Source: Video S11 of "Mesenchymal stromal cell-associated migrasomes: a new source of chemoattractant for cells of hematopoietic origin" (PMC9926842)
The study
The authors ask whether primary human bone marrow mesenchymal stromal cells (MSCs) make migrasomes, rounded membrane structures (up to about 3 µm) that grow on the retraction fibers left by cells, and how cells of hematopoietic origin behave around them.

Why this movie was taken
It belongs to the co-culture experiments. MSCs were seeded sub-confluently on fibronectin-coated glass for 24 h, then KG-1a cells (a human CD34+ acute myelogenous leukemia line) were added. Single-panel, label-free phase-contrast time-lapse; no fluorescent marker. The field contains MSC-associated migrasomes, including cell-free, detached ones. A white asterisk, where shown, is an author annotation. The printed clock, in minutes, runs from 0 to 270 over 55 frames (about 5 min per frame if evenly spaced; the Methods state 15 min intervals). Scale not given.

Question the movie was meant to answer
How do KG-1a cells behave in an area with MSC-associated migrasomes, and what, if anything, happens to the migrasomes they meet?

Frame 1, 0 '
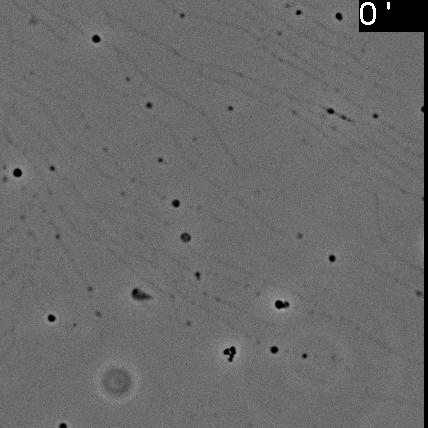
Mesenchymal stromal cells have crossed this fibronectin-coated glass and left behind a trail of membrane. As an MSC crawls, its rear stays anchored to fibronectin, probably through integrins, and the membrane is drawn out into retraction fibers. In other cells, migrasomes begin as local swellings of such fibers; tetraspanin- and cholesterol-rich domains then gather there, stiffen the membrane and stabilize them (PMC9950420). Integrin α5β1 lines the side facing the dish, and mature migrasomes can leak or rupture (PMC9786993).

Here, faint, roughly parallel fibers cross the upper field, suggesting a shared direction of retraction, yet no MSC body is in view. Dense, round bodies consistent with migrasomes are scattered singly or in small clusters. One sits on a spindle-like thickening of a fiber, while many others have no visible connection and are probably detached. One body is a pale ring rather than a dense sphere, so it has probably already lost some of its contents: in an MSC-only recording from the same study, dense bodies turn into such rings with no hematopoietic cell present. A teardrop-shaped body with a tapering tail may be a larger membrane remnant. Without a marker, some of these bodies could be other vesicles or debris.

The experiment adds KG-1a leukemia cells, a CD34+ line modelling hematopoietic progenitors, to ask whether they ignore, displace, bind or take up this material. No KG-1a cell is clearly identifiable yet; the large, blurred disc near the bottom lies out of focus and could be something floating above the glass. This is the baseline before any contact.

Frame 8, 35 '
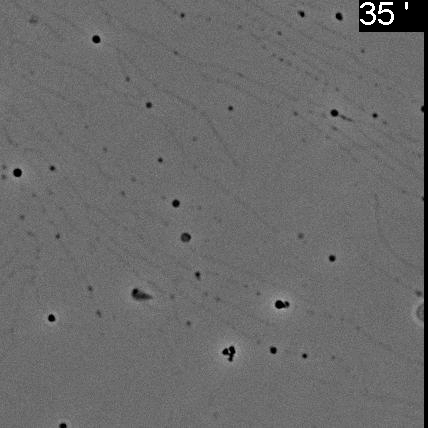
A migrasome-like body on a retraction fiber gathers into a compact sphere, while most of the other deposited membrane stays fixed. At the start it was the swelling of a spindle with a tail on each side; by about 20 minutes it has rounded up, shifted slightly toward the remaining tail and lost the opposite one. Probably the fiber detached or snapped on that side, and tension plus the low-curvature preference of the membrane drew the slack into the vesicle.

A dense, haloed sphere also appears beside a resting body at 5 minutes, travels past in uneven steps and is gone by 35 minutes. The resting body neither moves nor shrinks, so there is no sign of capture. The traveller is only modestly larger than the biggest deposits and shows no clear leading edge, so I would guess a drifting vesicle or cell fragment rather than an intact KG-1a cell. No definite KG-1a encounter has occurred yet.

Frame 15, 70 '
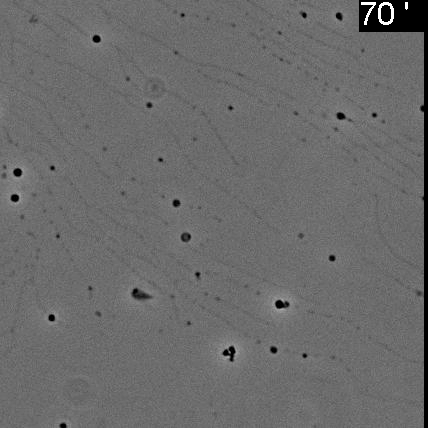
The rounded migrasome-like body is pulled further along its remaining fiber, which supports the earlier idea that a released fiber is retracting. The body moves between about 40 and 50 minutes and then stops, while the far end of the tail stays put and the stretch between them shortens. Probably membrane tension is drawing the fiber into the vesicle against an attachment that still holds at the far end.

A dense sphere also appears beside a resting body near the left edge by 50 minutes and stays there, close but not touching. No fiber visibly grew into it, so it more likely settled from the medium and stuck than formed in place. It could be a detached vesicle or a cell fragment.

Other material passes without staying, including an elongated body at 45 minutes and a larger, dense one at 60 minutes. Either could be a KG-1a cell or debris, but none lingers or visibly removes a deposit. The remaining deposits are essentially unchanged, so they are stable when left alone.

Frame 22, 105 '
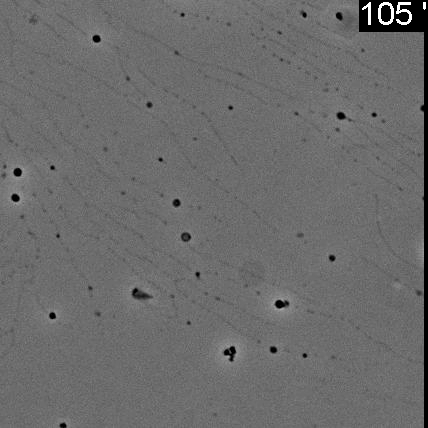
The deposited membrane holds its place, and the fiber retraction seen earlier has stalled. The tethered migrasome-like body and its short tail are unchanged from 70 to 105 minutes, so the remaining tension is probably balanced by adhesion to the fibronectin.

Several bodies pass through, each seen only briefly and mostly blurred, as expected for material floating above the glass. The closest approach comes at 100 minutes, when an irregular, dense body lies almost over the small deposit beside the tethered one. By 105 minutes it has gone, and both deposits remain with no visible loss of size, so proximity alone did not lead to removal. At roughly two to three times the width of the larger deposits, it could be a small cell or a fragment; without a scale I cannot call it a KG-1a cell.

The sphere that arrived near the left edge is still there, which supports stable sticking. A lone sphere lower down shifts slightly without leaving, perhaps because it is loosely tethered.

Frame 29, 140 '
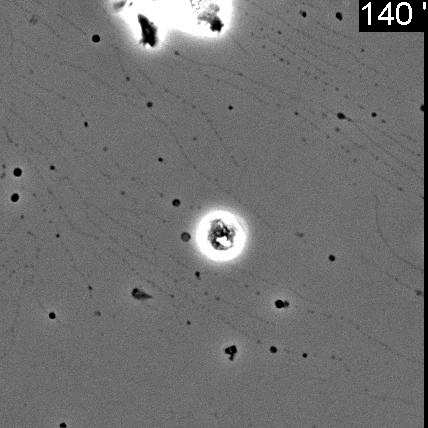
The fiber-borne migrasome-like body loses material without any cell touching it. Having been steady since 50 minutes, it becomes narrower and paler between 130 and 140, losing about a quarter of its contrast while its position and tail stay the same. Partial leakage, or drainage into the fiber, would look like this.

The first large cells also arrive. A thick, very refractile cell or cell group edges in over the upper fibers, first as a glow at 110 minutes, and shows differently placed dark, blunt extensions at 135 and 140, suggesting active protrusion. Its rounded, bright shape differs from the flat, finely granular MSCs in companion recordings and resembles the KG-1a cells there, so it is the better KG-1a candidate.

A granular, haloed sphere, clearly smaller than that mass, enters at the bottom by 130 minutes. It lies against the small cluster and its neighbouring single sphere at 135, and reaches the ring-like body by 140, assuming it is one object. It covers about two and a half of its haloed widths in that last step with no visible pseudopod, so drift or rolling is at least as likely as crawling; it may be a small or dying cell or a fragment. The deposits it passed are still in place. The cluster had rearranged slightly by 130 minutes, before the sphere reached it. A small dense body appears among the upper-left fibers at 140 and probably settled from the medium.

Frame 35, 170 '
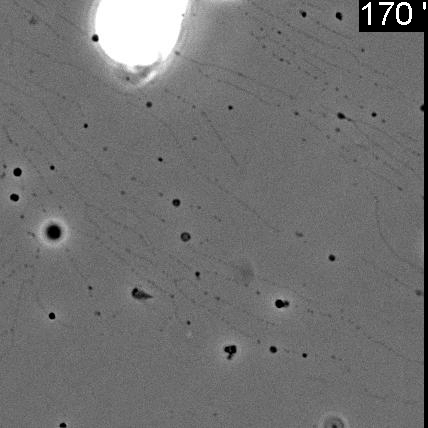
The granular sphere leaves the ring-like body and travels past several other deposits without visibly removing any. It covers roughly two to three body widths per five minutes until 150 minutes, slowing as it goes, then stops against the thick cell mass at 155 and 160; by 165 it can no longer be distinguished. A smaller dense sphere passes the lone sphere near 165 minutes and also moves toward the upper part of the field. This similar direction, with no visible leading edge on the granular sphere, favours drift or rolling in a weak current over directed crawling, though fast amoeboid movement remains possible. Every deposit along both routes persists.

The thick mass behaves differently. It pushes over the fibers and by 170 minutes extends a thin, ruffled sheet, probably a lamellipodium driven by actin polymerization and gripping the fibronectin. A restless ruffle on a rounded, very refractile body fits a probable KG-1a cell better than an MSC, which is flat and dim in the companion recordings. A deposit at its flank and a small, fiber-borne one at the sheet's front are still visible, and the larger deposit ahead is still dense, so there is no sign of uptake yet.

The small body that arrived at 140 minutes stays but rocks continually about one spot, as expected for a loose tether.

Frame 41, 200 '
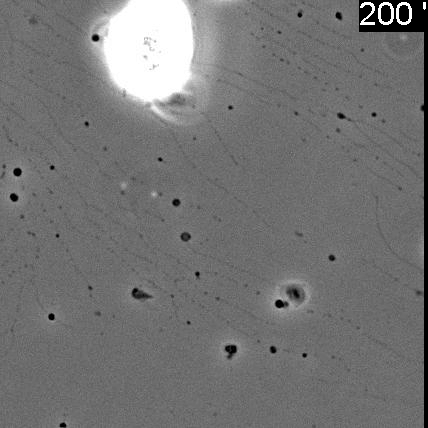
The larger deposit ahead of the cell abruptly loses density before the cell's body reaches it. It had been unchanged since the start; between 180 and 185 minutes it drops by about 40% in contrast without moving or shrinking in outline. The nearest visible ruffle then ends about two deposit widths away. Sudden loss of contents through a leaky or ruptured membrane would explain this, and in an MSC-only recording of the same study similar bodies turn pale with no hematopoietic cell nearby. A touch by a sheet too thin to see cannot be excluded.

The thick, refractile cell crawls onto the MSC-derived deposits in stages. Until 190 minutes its body barely advances while its ruffled front spreads, withdraws and reappears on different sides. By 195 it spreads a broader sheet and the body follows, covering a substantial fraction of its width by 200. This fits actin-driven probing followed by adhesion and contraction. The paled deposit is clear at the sheet's margin at 195 and only a faint smudge at the cell's edge by 200, so the bright halo is probably hiding it.

The deposit at the flank stays put, so contact there did not remove it. If the larger deposits are migrasomes no wider than 3 µm, this cell is about KG-1a size. The smaller granular body beside the paired deposit at 200, like the earlier granular sphere, is more likely a fragment.

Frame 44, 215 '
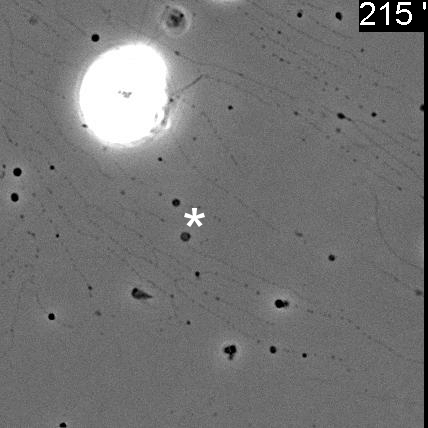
The thick, refractile cell, probably a KG-1a, repolarizes, rounds up and releases its grip on the deposits behind it. Its body hardly moves until 205 minutes while the ruffle sweeps round its margin. By 210 a thin sheet has spread from the opposite flank, and by 215 the body has shifted about half its width toward that side and further into the field. This fits actin-driven exploration followed by contraction and rear release.

The larger deposit that had turned pale is visible again at 205 minutes as a faint disc at the cell's edge, in its original place. It had therefore been masked by the bright margin, not taken. By 215 the cell's body lies over it.

A thin, straight strand now runs from the trailing side to a kink in the fiber network, so it is probably under tension. It could be the cell's own retraction fiber or an MSC fiber it has caught.

The flank deposit stays in place after the cell leaves, so prolonged contact did not remove it. The small, loosely tethered body lies against the cell's edge at 215; its slight shifts are no larger than the rocking it showed before, so they do not show that the cell pulled it. The granular body has left the pair, which remains. The marked deposits are still untouched.

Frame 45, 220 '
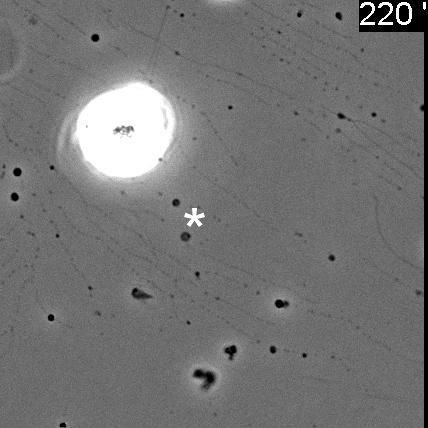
The probable KG-1a cell crawls on toward the two marked deposits, moving about 40% of its width in five minutes and leaving a gap of roughly a third of its width to the nearer one. A faint, thin sheet, probably an actin-rich lamellipodium, extends from its left flank rather than straight ahead. The cell is therefore probably still exploring sideways while cortical contraction or a hidden front moves the body, though passive shifting cannot be excluded.

The strand to the kinked fiber is no longer visible, consistent with release or breakage, and a straighter one now runs behind the cell. This could be its own retraction fiber or a caught MSC fiber.

Two small deposits now show through or at the cell's bright margin, almost where they were, so the cell has overlapped them without carrying them along. The larger, paled deposit still lies beneath the rear part of the cell, so its state after contact cannot be read yet. An irregular clump appears near the lower cluster, which remains intact.

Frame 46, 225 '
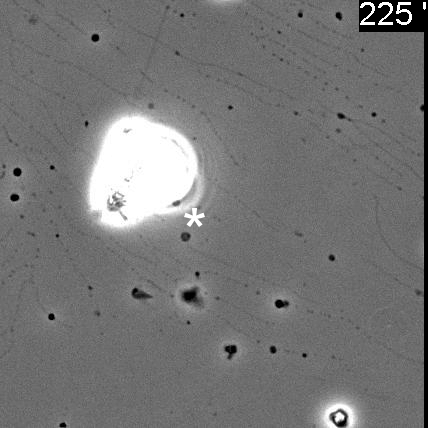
The probable KG-1a cell makes its first contact with a marked migrasome-like body. It moves nearly half its width, withdraws the sheet from its left flank and spreads a new one on the opposite side, over or against the nearer body. This fits actin-driven repolarization followed by contraction. The body keeps its position but looks elongated at the cell's bright margin. The cell may be gripping or flattening it, although its halo could distort the outline. Uptake cannot be called, and the second marked body is untouched.

The cell also changes from round to lobed, with dark, folded structure in its lower lobe, perhaps surface ruffles. The straight strand behind it lengthens and follows its movement, favouring a retraction fiber of its own.

The vacated ground shows two outcomes. The larger deposit is back at its original site and about as pale as it was before the cell covered it, so the passage neither removed nor visibly emptied it further. The small fiber-borne deposit that the cell's sheet first reached at 170 minutes has gone, and so has the fiber beside it: the first loss along the cell's route. It could have been pulled off, dispersed or taken up. The loosely tethered small body is still present. The irregular clump has left the intact lower cluster, and a similar one lies above it, probably drifting.

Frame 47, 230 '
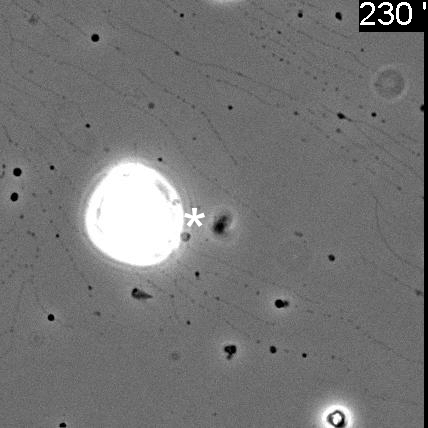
The probable KG-1a cell pulls itself together from a lobed shape into a compact, nearly round one and moves about two-fifths of its width onto the marked migrasome-like bodies. The sheet spread at 225 minutes and the folded lower lobe are gone, and the trailing strand can no longer be seen. This fits cortical actomyosin contraction with rear release, the strand having retracted or snapped.

The nearer marked body now lies inside the cell's bright outline, where a small, irregular structure remains at almost exactly its former position. The cell has probably climbed over it while it stays anchored to fibronectin; early engulfment would look similar, so uptake is still unproven. The second body has kept its place and now touches the cell's edge, its first contact.

The small, dense deposit uncovered near the cell's rear has been at this spot since the start. It has not moved or lost density after being overrun, so the cell passed over it without carrying it off. An irregular clump near the marked pair is blurred, so probably floating.

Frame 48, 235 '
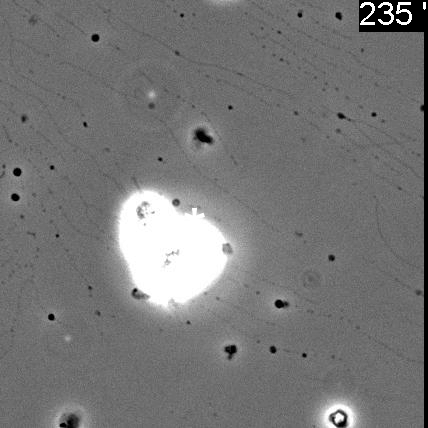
The probable KG-1a cell breaks its compact shape and surges about half a width past the marked pair, becoming two-lobed. A broad front lobe leads and a smaller rear lobe drags behind, with short strands trailing from it. This fits a new actin-driven front with a still-adherent, contracting rear, the strands probably being retraction fibers.

The nearer marked migrasome-like body settles the question left open at 230 minutes: it reappears round and intact in the notch between the lobes, at its former position. The cell had therefore covered or pressed against it without internalizing or dislodging it.

The second marked body is no longer visible where it was, now beneath or within the front lobe. A similar-sized but angular grey structure sits at the leading edge. It could be that body carried or pushed forward, or a surface ruffle; the body may equally be hidden or engulfed.

The cell also reaches the teardrop remnant, overlapping its tail while its head stays anchored. The floating clump has moved off the other way, so it was not captured.

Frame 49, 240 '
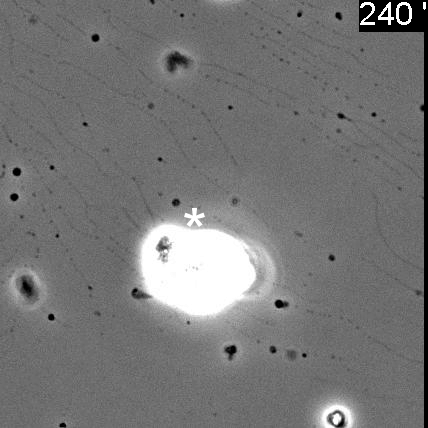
The probable KG-1a cell turns its surge into a directed crawl, spreading a broad, thin lamellipodium from its far flank toward the paired deposit while its rear follows. The body shifts about a third of its width and the notch between its lobes becomes shallower. Actin polymerization probably drives the sheet while actomyosin contraction pulls the rear forward; thin strands behind the rear lobe suggest retraction fibers, though caught MSC fibers remain possible.

The nearer marked migrasome-like body, now clear of the cell, stays round and in place, which confirms that contact neither removed nor internalized it. The second body's original site still lies under the cell, so its fate cannot be read yet. The angular structure is no longer distinct at the front, so it could have been a transient ruffle or been covered. A pale, ring-like body appears beyond the marked pair: perhaps the second body displaced, but just as likely a floating vesicle.

The dark, granular patch travels with the rear lobe, so it probably belongs to the cell rather than an anchored deposit. The teardrop's head stays fixed, its tail still reaching the cell's edge.

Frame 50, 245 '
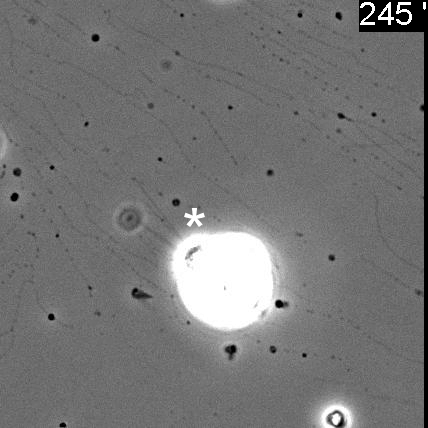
The probable KG-1a cell completes a crawling step: its body moves up into the ground its lamellipodium had covered, and its rear follows. The broad sheet is reduced to a faint rim and the two lobes have merged into a compact, nearly round cell, consistent with actomyosin contraction and rear release. Several fine strands fan out behind it, probably retraction fibers, as KG-1a cells trail in companion recordings, though some may be uncovered MSC fibers.

An untouched migrasome-like body near the left edge abruptly turns pale, losing about a third of its summed contrast in five minutes while keeping its outline and position. No cell is near it, so a deposit can lose its contents without contact.

The front edge now reaches the paired deposit, which has not moved or shrunk; small dark folds beside it may be new ruffles. Behind, the teardrop remnant regains its full outline with its tail intact, so contact did not strip it off. The nearer marked body also persists, while the second one's site is still inside the cell's bright margin.

The granular patch again travels with the rear, now smaller and curved. The pale ring-like body has left its place and a similar small body lies farther out, as expected if it is drifting; whether it is the second marked body cannot be told.

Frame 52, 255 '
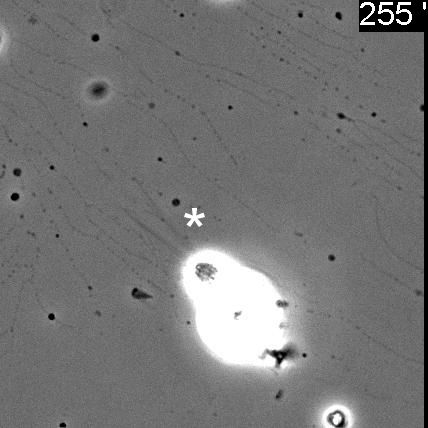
The probable KG-1a cell moves off the marked site, and the second migrasome-like body is gone. This is the first clear view of that spot since the cell covered it at 235 minutes: by 255 the bare background is visible there, while the nearer marked body sits intact a short distance away. Displacement, rupture, attachment to the cell surface and internalization would all leave an empty site, so removal is shown but its route is not.

The cell first probes the paired deposit, then polarizes and surges past it. At 250 minutes its body is nearly stationary while a short, folded protrusion, probably an actin-rich ruffle, reaches the still dense, round deposit. By 255 it has elongated along a new axis toward the lower deposits, with a broad front, a dark, angular ruffle at the tip, and a narrow rear lobe resembling the uropod of a migrating leukocyte. Fibers still run toward that lobe, so contraction may be working against residual adhesion.

A paler, two-part structure lies at the cell's margin almost where the paired deposit was, so the pair is probably overlapped, though flattening is possible. The lower cluster and its nearest neighbour have vanished beneath the front or its ruffle; uptake cannot be called. A small elongated body beyond the front could be a displaced piece or a drifting fragment. The granular patch enlarges within the rear lobe, supporting a cell structure. The teardrop persists.

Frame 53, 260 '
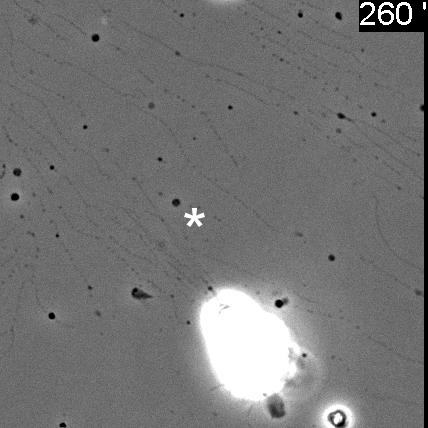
The probable KG-1a cell converts its surge into net displacement: the narrow rear lobe is drawn into a compact oval body, which moves about a third of a cell width toward the lower deposits. A faint, broad sheet replaces the angular ruffle on the leading flank, consistent with renewed actin-driven spreading while actomyosin contraction pulls in the rear. The granular patch shrinks to fine folds as the lobe retracts, so it was probably crumpled membrane or a thin zone of the cell.

The paired deposit emerges clear of the cell, its main body dense and round at its former site. That rules out lasting flattening or uptake; its pale look came from overlap with the cell. Its smaller partner has swung about 20 degrees around it, so the cell pushed or pulled on the pair without breaking the link.

The small deposit that had sat below the marked pair since the start is missing from its uncovered site. A dense body, absent from its own site before the cell came, now lies at the cell's rear where fibers converge, about a sixth of a cell width farther along the cell's route. The cell may have dragged the deposit there and left it on a fiber, but a new swelling on the cell's own retraction fiber would look similar.

A small deposit lies at or under the new sheet without having moved. The lower cluster remains hidden. A larger grey body beyond the front could be a protrusion, a displaced fragment or floating material.

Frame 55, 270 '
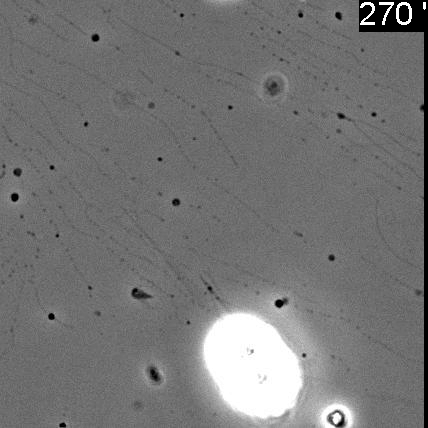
The probable KG-1a cell finishes another crawl cycle and ends the movie compact. By 265 minutes it has withdrawn its broad sheet, leaving only a folded rim at the leading lobe, and a waist appears. By 270 the lobes have merged into a smooth oval, advanced about a quarter of a cell width in all. Cortical actomyosin contraction is probably drawing the rear toward a still-adherent front.

A beaded fiber is exposed behind the cell. Its dense body has not moved since 260, so it is now anchored. It could be the missing small deposit, dragged and then left behind, or a swelling on the cell's own retraction fiber.

The cell leaves most deposits in place, yet it has cleared some. Of 13 bodies measurable on ground it crossed and then uncovered, about four are gone, including the second marked one. Of 37 bodies it never crossed, only one faint one is lost. Loss therefore goes with contact. The paired deposit, the small one at the flank, the teardrop and the nearer marked body all persist, and the paired deposit's smaller partner keeps its new angle.

The lower cluster and its nearest neighbour stay hidden. An irregular dark structure inside the outline travels with the cell, perhaps a membrane fold or carried material. Uptake therefore remains possible, but the label-free contrast cannot show it.

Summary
MSC membrane stays on the fibronectin as retraction fibers and migrasome-like bodies. Left alone, nearly all keep their places from 0 to 270 minutes, but some change. One fiber-borne body rounded up by about 20 minutes, was drawn along its fiber by 50, probably by tension, and lost about a quarter of its contrast at 130–140 with no cell near it. Smaller bodies drifted past without visible effect.

A large refractile cell entered from about 110 minutes and crawled over the deposits in cycles of ruffling, spreading, compaction and rear release, as expected for actin protrusion and actomyosin contraction. I call it a probable KG-1a cell: KG-1a cells in companion recordings have the same bright, rounded or lobed body and trailing fan of strands. The smaller granular sphere at 130–160 minutes is more likely a small or dying cell or a fragment.

The cell met the marked pair from 225 minutes. The nearer body re-emerged intact at 235. The second touched the cell at 230 and was hidden from 235; its site was empty when uncovered at 255. The cell released the lower paired deposit by 260, its smaller partner swung about 20 degrees, and ended over the lower cluster and its nearest neighbour.

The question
The movie answers it partly. A probable KG-1a cell actively migrates over MSC-derived deposits, deforming around them and leaving most in place: compare the nearer marked body at 220, 240 and 270 minutes, and the paired deposit at 255 and 260. Some are removed. Of 13 bodies measurable on ground the cell crossed and uncovered, about four are gone, against one faint body of 37 it never crossed. The second marked body is the clearest case. Contact-linked removal is therefore well supported in this one cell's path. Internalization is plausible, but surface attachment, rupture or displacement would look similar, because the cell's bright halo hides its interior. Attraction toward migrasomes and the lower cluster's fate remain unproven.

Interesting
1. Migrasome-like bodies lose density abruptly, and this need not involve a KG-1a cell. The larger deposit overrun after 200 minutes paled by about 40% between 180 and 185, before the cell's body reached it, and was no paler when uncovered at 225. A body near the left edge, never contacted, paled between 240 and 245. An MSC-only recording of the study shows similar paling. Leakage or rupture is likely (known for migrasomes, PMC9786993); membrane and luminal dyes would test it. Here emptying and disappearance look like separate events: paled bodies stayed put.

2. The marked neighbors had different fates, and the one that vanished already looked paler and ring-like at baseline. Weak tethering or leaky, ligand-exposing membrane could favor removal. This is speculative from one pair, and the larger paled deposit survived being overrun; annexin V, integrin labeling and detachment under flow, followed by scoring many contacts, would test it.

3. The small deposit below the pair is absent from its original site at 260 and 270, while a dense body, not there before, lies on a beaded fiber about a sixth of a cell width along the cell's route. The cell may have dragged and re-tethered it. This match is tentative; differently labeled MSC and KG-1a membranes would distinguish transfer from a new KG-1a retraction fiber.

